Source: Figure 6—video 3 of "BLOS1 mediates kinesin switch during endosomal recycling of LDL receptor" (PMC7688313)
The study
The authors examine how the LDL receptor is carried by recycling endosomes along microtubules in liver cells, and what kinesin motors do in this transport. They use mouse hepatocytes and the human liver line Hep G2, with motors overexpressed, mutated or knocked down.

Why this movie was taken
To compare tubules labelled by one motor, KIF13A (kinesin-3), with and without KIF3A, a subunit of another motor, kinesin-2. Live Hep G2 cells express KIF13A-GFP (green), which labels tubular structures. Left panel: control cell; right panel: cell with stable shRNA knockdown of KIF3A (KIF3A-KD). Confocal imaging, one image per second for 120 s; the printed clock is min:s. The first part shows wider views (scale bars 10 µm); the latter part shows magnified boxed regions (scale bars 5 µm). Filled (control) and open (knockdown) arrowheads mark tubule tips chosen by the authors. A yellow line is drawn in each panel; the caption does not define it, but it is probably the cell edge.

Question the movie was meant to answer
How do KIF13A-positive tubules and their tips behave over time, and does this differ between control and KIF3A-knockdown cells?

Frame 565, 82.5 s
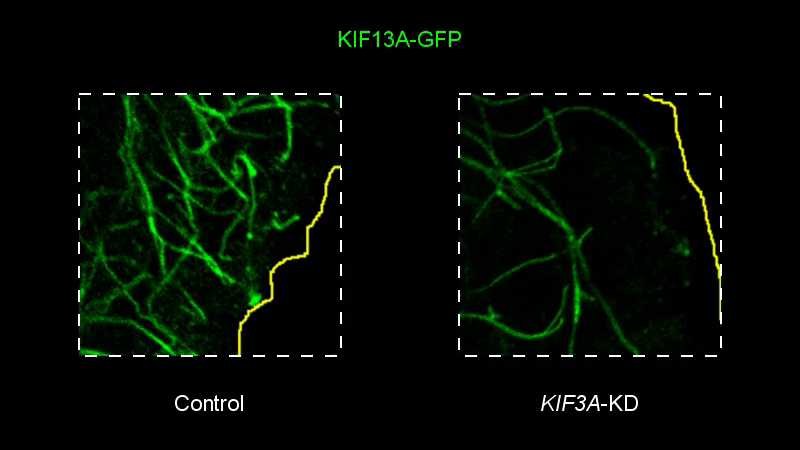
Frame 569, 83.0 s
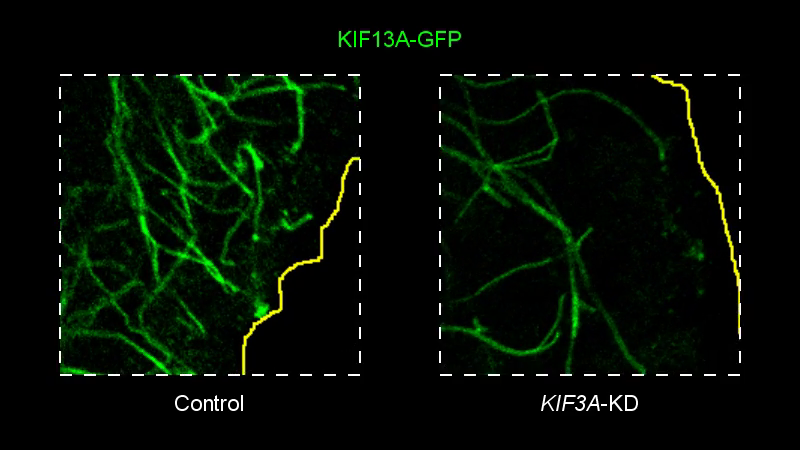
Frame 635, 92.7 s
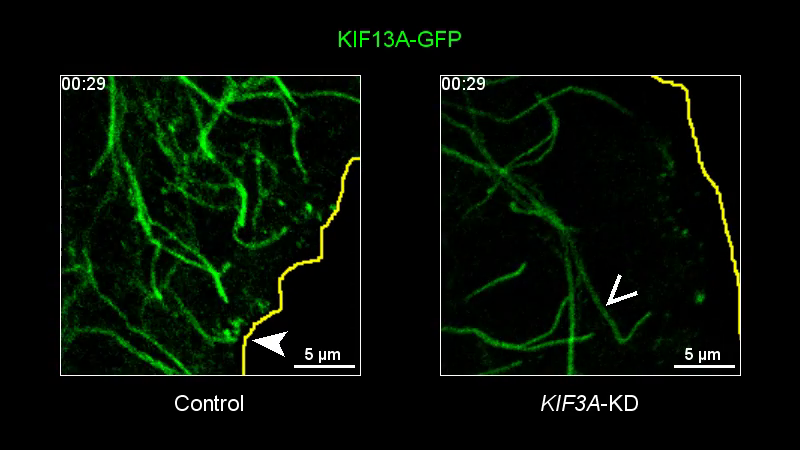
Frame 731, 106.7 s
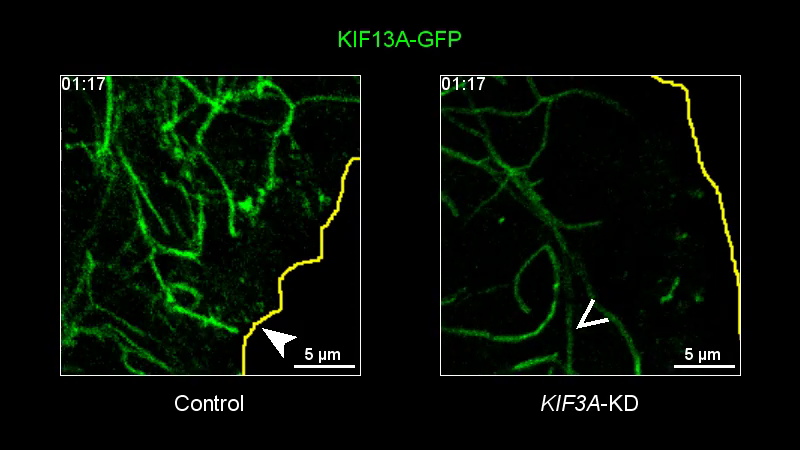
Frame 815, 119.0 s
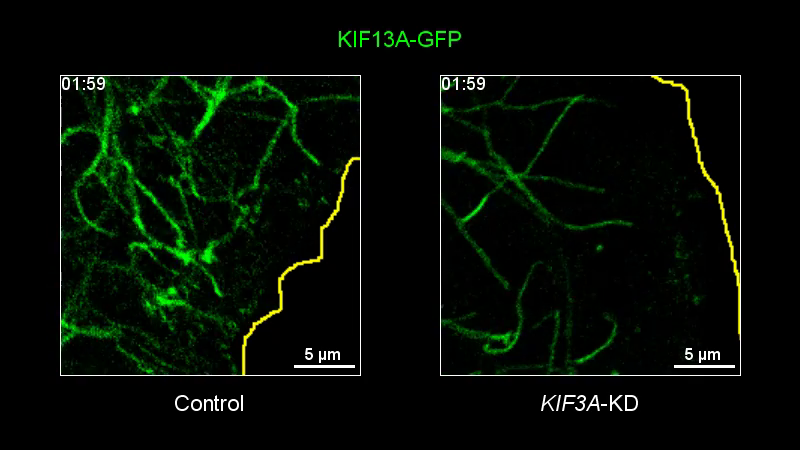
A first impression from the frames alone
A severed tubule end appears to fold and compact into one bright punctum. The piece that separates from the oblique tubule around 01:10 is a short rod at 01:12-01:17 and a bent V at 01:24. At 01:36 a compact bright spot sits in almost the same place; the wide view also has a bright spot there at 01:37. A cut tubule that loses motor tension could shorten into a rounder carrier, so fission may make vesicle-like carriers and not only debris. Earlier notes followed the piece only as 'free'. Identity across the sampled images is inferred, and a rod turning to point along the optical axis would also look like a bright spot.

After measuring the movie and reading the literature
A freed membrane tubule curls into a spot
In one KIF3A-depleted liver cell, one freed piece of motor-coated membrane tube stayed a mobile rod for about 15 seconds, then curled into a compact bright spot without losing light, and vanished within a few seconds; other freed pieces did not clearly do the same.

What could not be tested comes first: there is no z-stack, cargo label or microtubule channel, and one cell per condition. Cause, carrier identity and final fate therefore stay open. What follows is one clean event in one KIF3A-knockdown cell.

In every one-second image, the first reader's inference holds for this piece. At 64-70 s the rod is attached to the oblique tubule; a second strand rises beside it, the end folds, and by 71 s it is free. It then stays an extended, bending, mobile rod for about 15 s. At 84-86 s it hooks, at 87-89 s it is a C, and from 90 s a compact spot. The major axis falls from 34-48 px in most rod frames to 14-23 px, while summed signal does not fall (about 15,600 to 18,100). The wide view of the same recording shows the same course, with a larger rise of about 25%. The rise may be threshold bias, focus or added material, so exact conservation is not shown.

One object is present throughout, so replacement by another punctum is excluded. An upright rod should lose light and would not pass through a C; this is inference, as section thickness is unknown. Coiling or crumpling is the best reading. A true round vesicle is below resolution.

The proposed cause is weaker. Shortening came about 15 s after separation. Of four apparently free pieces in this cell, only this one compacted cleanly. One stayed a rod and one faded. One became compact but doubled in signal and reopened into a branch. A looped tubule in the control cell also coils, so nothing ties this to KIF3A loss. Three other movies were opened but not searched fully, with no repeat found.

The spot's end is new relative to the first note: after 14 s almost in place it dims over a few seconds with a brief, faint halo, while neighbours stay sharp. Fusion with the plasma membrane and local exit from focus both fit; most of the lost light is not in the halo.

The authors describe tip extension and retraction. Figure 6f uses this recording but crops the event away, and Figure 7b counts tip outcomes only. Fission of KIF13A-linked tubules followed by fusion is already a published model (PMC9081326), and tubules detaching into short tubules or vesicles are described elsewhere. What is left as new is one well-followed shape change, not found in print in a limited search. Interest is modest.

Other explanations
1. Rod tilting onto the optical axis: about 0.05. For: one plane only; no z test. Against: V and C stages; an upright 3-4 um rod should lose light in a thin section, while the sum rose. Section thickness unknown. 
2. Rod leaves and another punctum arrives: below 0.03; one object in every frame. 
3. Extra material joins the piece during compaction: about 0.1 as a contributor. For: sum up 16-25%. Against: no arriving object seen. 
4. Whole-frame focus or display change: below 0.03; neighbours unchanged. Display gamma unknown. 
5. Disappearance: plasma-membrane fusion or motor release, about 0.4 (abrupt, brief halo); local exit from focus, about 0.5 (also dims and blurs; most lost light is not found in the halo). Untested. 
6. KIF3A loss as cause: untested, one cell per condition; the control cell also shows a looped tubule coiling at 76-101 s.

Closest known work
Nearest opened: PMC9081326 (keyword passages), KIF13A review; its model has long tubular recycling endosomes undergo fission and then fuse with the plasma membrane or melanosomes. Same: fission of KIF13A-linked tubules. New here: only the shape and signal course of one freed piece. 
PMC4637876 (opened, passages): liposome-induced tubules; a long tubule detached into short tubules or single vesicles. Same: detachment. Differs: other membrane; no signal-conserving curl in the passages. 
PMC4214196 (not opened, abstract): EHD1/MICAL-L1/GRAF1 in vesiculation of tubular recycling endosomes. Same: tubules to vesicles. Differs: perturbation study. 
PMC3091875 (opened, passages): tubule fission; follows the residual endosome. 
PMC13408501 (opened, passages): tubular and pearled structures and detached recycling endosomes; other route. 
PMC9355896 (not opened): KIF3A and KIF13A in MT1-MMP transport.

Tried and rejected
Spliced or repeated frames: none after frame 575 in the KD panel. Automatic tracking of isolated parts: 60 tracks control, 89 KD, of six or more frames, but many are tips, crossings and static marks; not usable as a fragment rate. Candidates at the lower KD edge and in the control: not clean compactions, and the first counts against a general rule. First measuring script failed at the scale bar, redone. Proof of fusion from a spreading halo: rejected, most lost light is not recovered in it.

